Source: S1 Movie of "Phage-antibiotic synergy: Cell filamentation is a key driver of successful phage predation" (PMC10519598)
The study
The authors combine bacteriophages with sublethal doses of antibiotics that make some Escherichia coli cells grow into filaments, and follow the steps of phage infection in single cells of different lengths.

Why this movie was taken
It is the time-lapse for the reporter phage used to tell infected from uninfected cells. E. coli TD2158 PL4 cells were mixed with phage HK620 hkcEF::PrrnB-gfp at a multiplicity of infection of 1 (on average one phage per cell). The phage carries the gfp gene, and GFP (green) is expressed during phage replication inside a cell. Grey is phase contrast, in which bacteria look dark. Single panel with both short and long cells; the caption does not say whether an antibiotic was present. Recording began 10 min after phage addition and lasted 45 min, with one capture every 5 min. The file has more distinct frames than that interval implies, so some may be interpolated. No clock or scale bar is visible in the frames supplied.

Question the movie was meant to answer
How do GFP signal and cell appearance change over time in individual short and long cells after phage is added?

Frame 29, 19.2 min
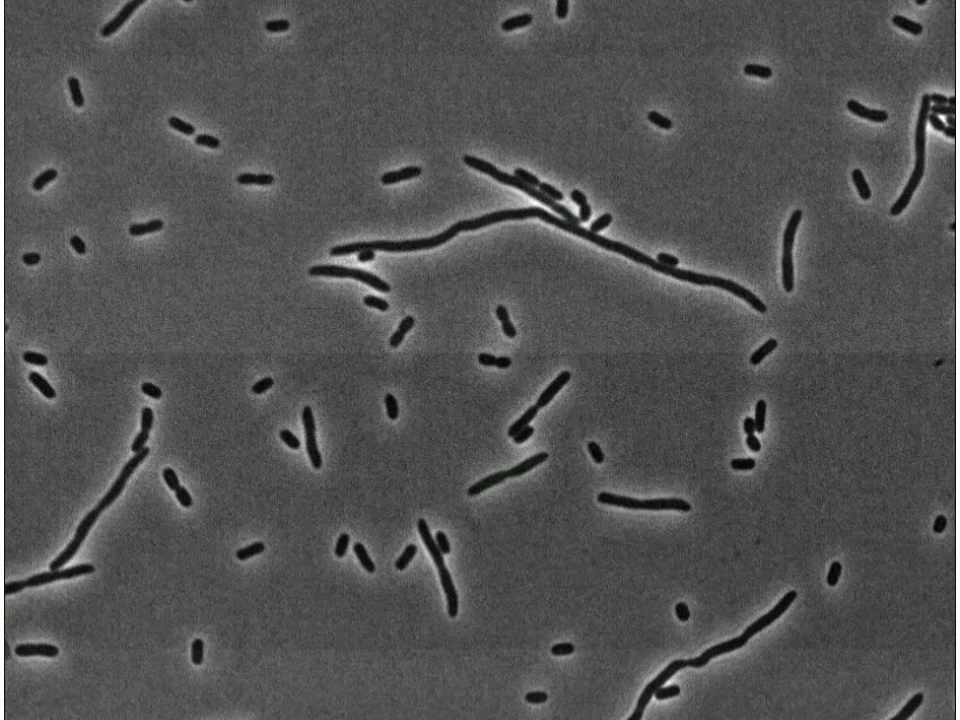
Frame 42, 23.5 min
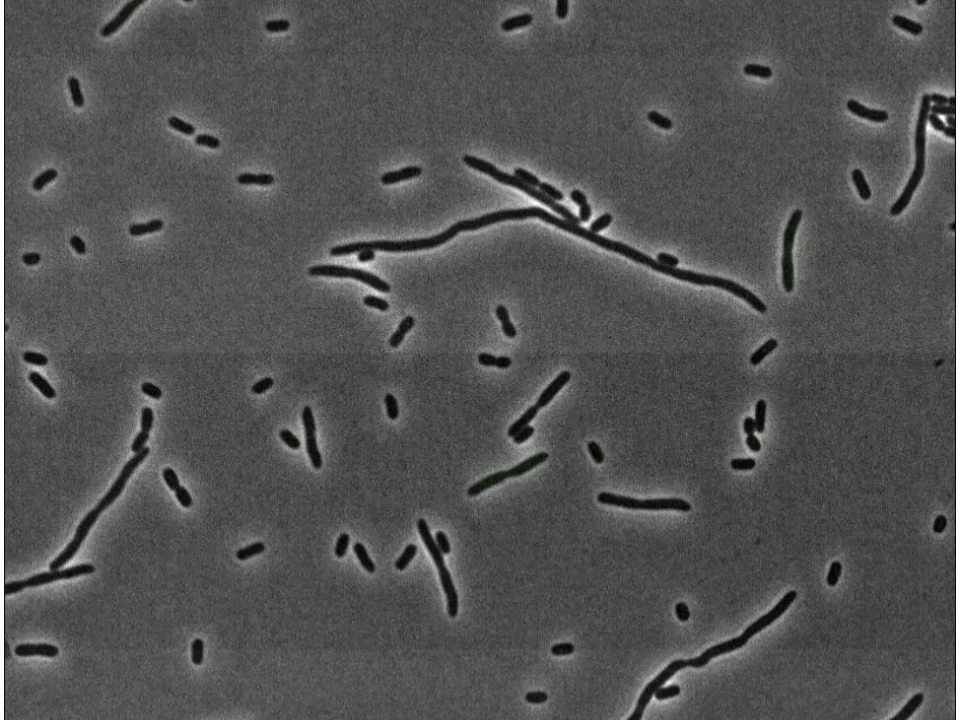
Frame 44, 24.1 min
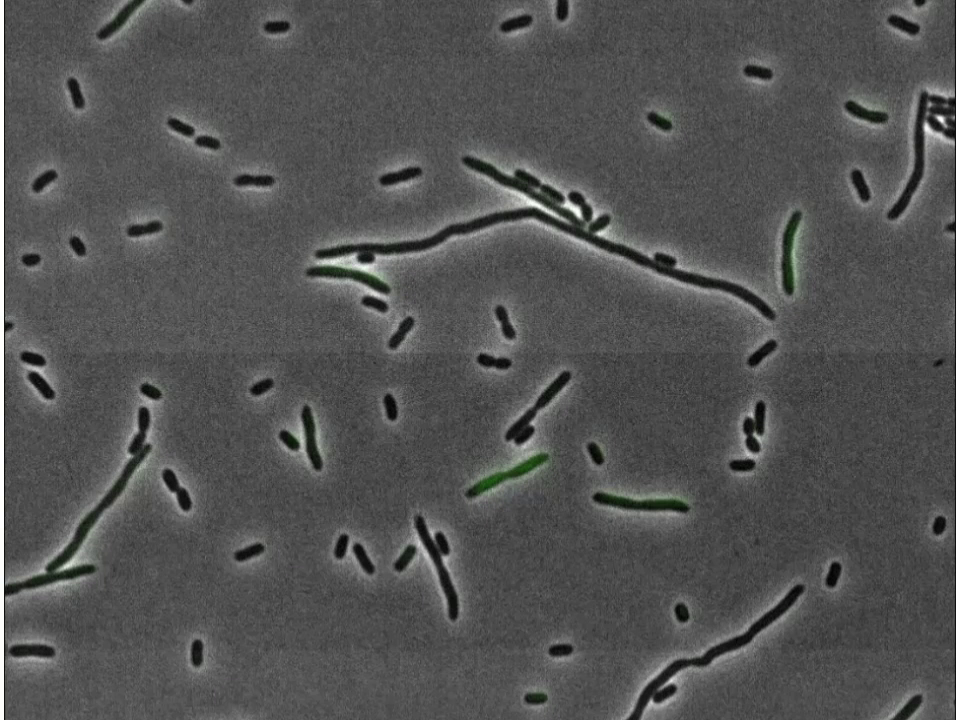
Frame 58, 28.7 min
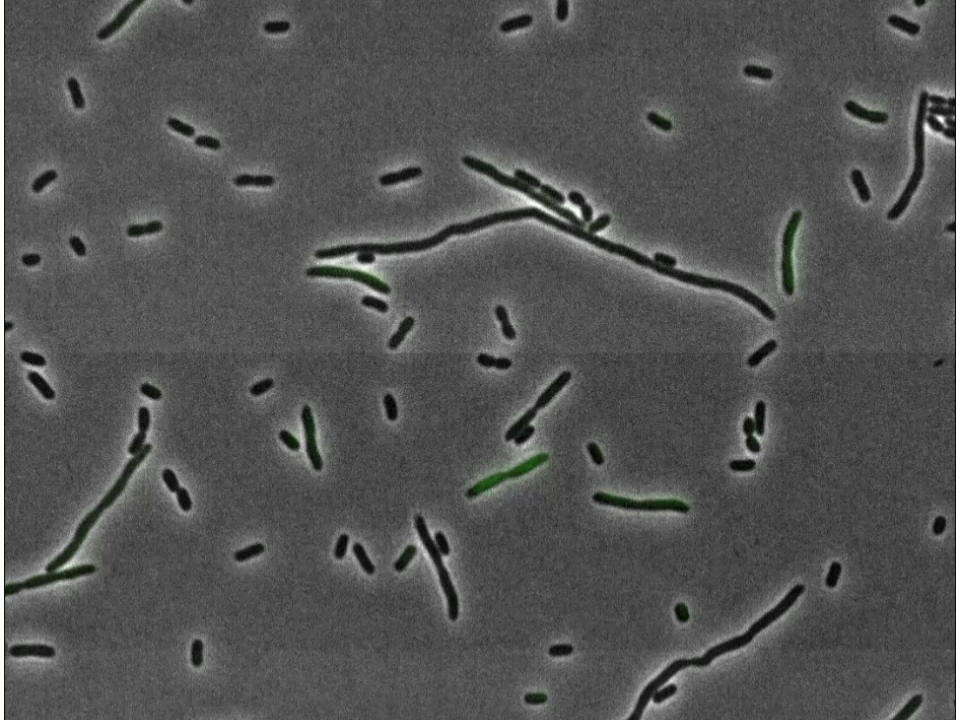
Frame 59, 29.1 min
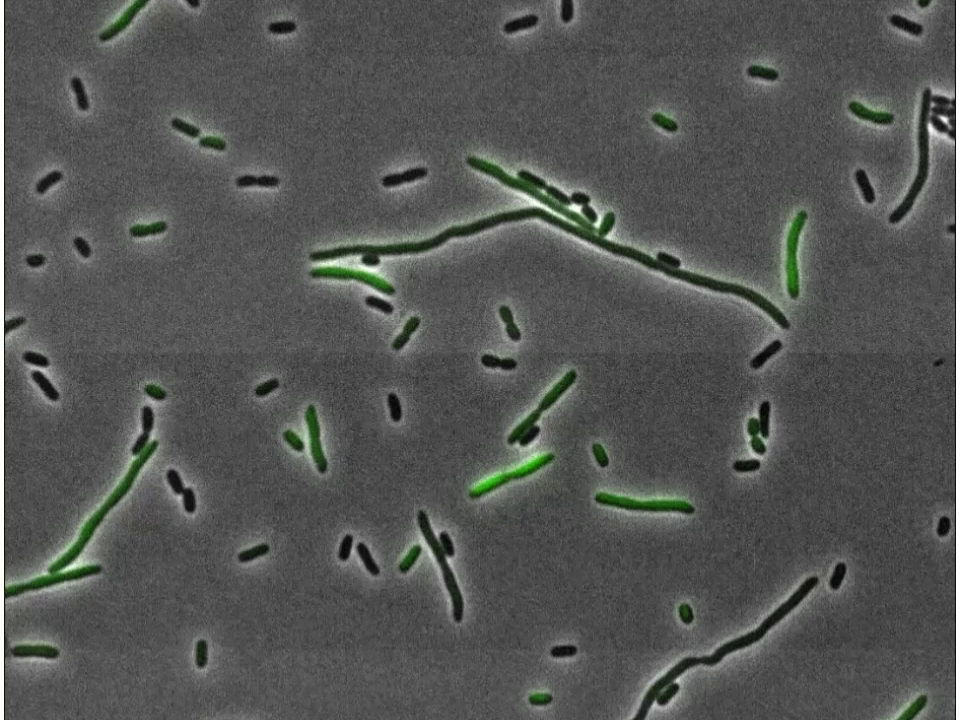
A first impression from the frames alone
Mid-length filaments show GFP earlier and more brightly than infected rods, opposite to a simple dose-per-volume expectation. Seen: the first clear GFP is in mid-length filaments at about 20 to 25 min. They stay much brighter per unit area than most positive rods through 43.8 min. Known: if adsorption scales with surface, mean phage per volume is similar at all lengths, and an infected rod must hold at least one genome in a small volume. Its gene concentration should then be equal or higher. Inference: filaments may support more expression per phage, through a different physiological state, higher PrrnB activity or more ribosomes. Alternatively, several genomes in one cytoplasm may speed the lytic programme more than proportionally. Greater target size alone explains why filaments are more often positive, but not why their GFP is more concentrated.

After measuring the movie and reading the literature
Mid-length infected filaments glow sooner than infected rods
In this one movie, 10 of 12 medium-length filamentous bacteria infected by a glowing phage were brighter than the typical infected short cell and the group lit up about four minutes sooner, but the two longest filaments were not ahead, and the cause is untested.

The cause could not be tested here: phage entries are not labelled, there is one movie, and the images are display-scaled. What follows separates what is seen from what is inferred.

Phage HK620 carries gfp, so a cell's green signal follows infection inside it. The first reader saw mid-length filaments turn green earliest and brightest and suggested more expression per phage.

The movie holds ten captures five minutes apart. In segmented cells the observation holds for mid-length filaments: 10 of 12 exceed the median positive rod at 25, 30 and 35 min. Medians at 30 min are 40.5 and 15.1. Excluding glare, touching or edge cells, or the three brightest filaments, leaves the difference. Modelled blur is too small to explain it. The display's black level inflates the ratio; a rough correction leaves nearly two-fold. Mid filaments cross threshold about four minutes sooner, less than one capture interval.

It does not hold for filaments in general. Neither of the two longest exceeds the median rod at 30 min, and among filaments brightness falls with length. Half the mid filaments lie within the rod range. The paper's Fig 5a stills show bright short cells and a dim long filament.

Does the programme start sooner or run faster? Cells matched at 30 min reach similar brightness at 35 min, and the same fit detects an injected 20% excess. But from 25 to 30 min mid filaments gain 1.20 times as much (CI 1.04-1.37), against a pure time shift, although matching near the black level biases this upward. I favour an earlier start at about 45%: filaments catch more phages at equal density per surface (Fig 3), so first entry should come sooner. Physiology remains at about 25%, chance about 20%. Additive dose fails to reach the observed ratio in simulation, as the reader argued; a first-entry model fits only partly and wrongly makes the longest filaments brightest.

The paper reports infection frequency by size, pooled GFP kinetics (S4) and SOS against length (Fig 10); I found no GFP timing or concentration by length. Earlier expression set by the fastest of several viruses is known for HIV (PMC5094736). What is left as new is small: one field, 12 mid filaments, and a gain the two longest do not share. Raw images, counted entries and an uninfected PrrnB-gfp strain would decide it.

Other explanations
1. Physiological state (ribosomes, promoter activity, replication capacity in filaments), about 25%. For: 1.20-fold faster rise from 25 to 30 min at matched signal; SOS activity rises with length in ciprofloxacin (Fig 10c); burst up 28-36% with unchanged latency, for which the paper suggests an enhanced production rate. Against: no clear excess from 30 to 35 min; brightness falls with length within filaments, whereas SOS rises; antibiotic in this movie unstated.

2. Chance or single-field heterogeneity, mid group defined after looking, about 20%. For: 12 mid and 2 long cells, wide overlap, p=0.057 in the strictest comparison of rods with all filaments, Fig 5a. Against: 10 of 12, leave-one-out p at most 0.0044 at 30 min.

3. Optics, glare, display or thickness as the whole effect, about 5%. Modelled blur loss in rods 3-22%; phase masks of filaments not wider (8.3 px, n=5, against 9.2 px, n=42); no significant trend with position, the strongest being y, p=0.09. Black level inflates ratios but does not reverse ranks.

4. Cooperation between co-infecting genomes, about 5%. Could speed the start; dim long filaments argue against a simple form. Untested.

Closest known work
Nearest: PMC10519598 (source, opened): same movie; filaments infected more often, pooled GFP kinetics, larger bursts with antibiotic. Left as new: in this one field, earlier and brighter GFP in mid-length filaments, not shared by the two longest.

PMC5094736 (opened, passages): several HIV per cell give earlier expression, set by the fastest virus, not cooperation. Same proposed mechanism; no phage or cell-length effect.

PMC12510666 (opened, passages): filamentation raises T5 and T7 burst size, latency delayed for T5, unchanged for T7; bulk one-step growth, no GFP per area.

PMC5303824 (opened, passages): lambda genomes arrive at different times and compete in lysis, about 100 progeny regardless of MOI; no filaments.

PMC4126663 (opened, passages): lambda decision depends on phage number beyond phage per volume; concerns lysogeny.

PMC5911998 (abstract in search only): T4 burst rises with host growth rate; bulk.

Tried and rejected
- Saturation as cause: rejected, difference present at 25-35 min.
- Glare, touching and edge cells: removed, difference stays; isolated set has only 4 mid filaments, p=0.0001.
- Late-infected rods only: restriction to cells positive by 25 or 30 min shrinks the gap (mid p=0.008, 0.011; all filaments by 30 min p=0.057).
- Few bright outliers: dropping the three brightest mid filaments leaves p=0.05, 0.024, 0.013 at 25, 30, 35 min.
- Blur, thickness, position: insufficient.
- Additive dose simulation: does not reach the observed mean ratio; first-entry simulation: partial fit, wrong for long filaments.
- My earlier wording that rods and mid filaments rise identically was too strong: equal from 30 to 35 min, not from 25 to 30 min. The onset shift is corrected from about three to about four minutes.
- Touching-cell masks 102, 103, 113 were wrong and dropped; 114 left out of class comparisons. The box check in a check was misplaced and is not used.
- Fig 5a could not be measured (file not in sandbox).

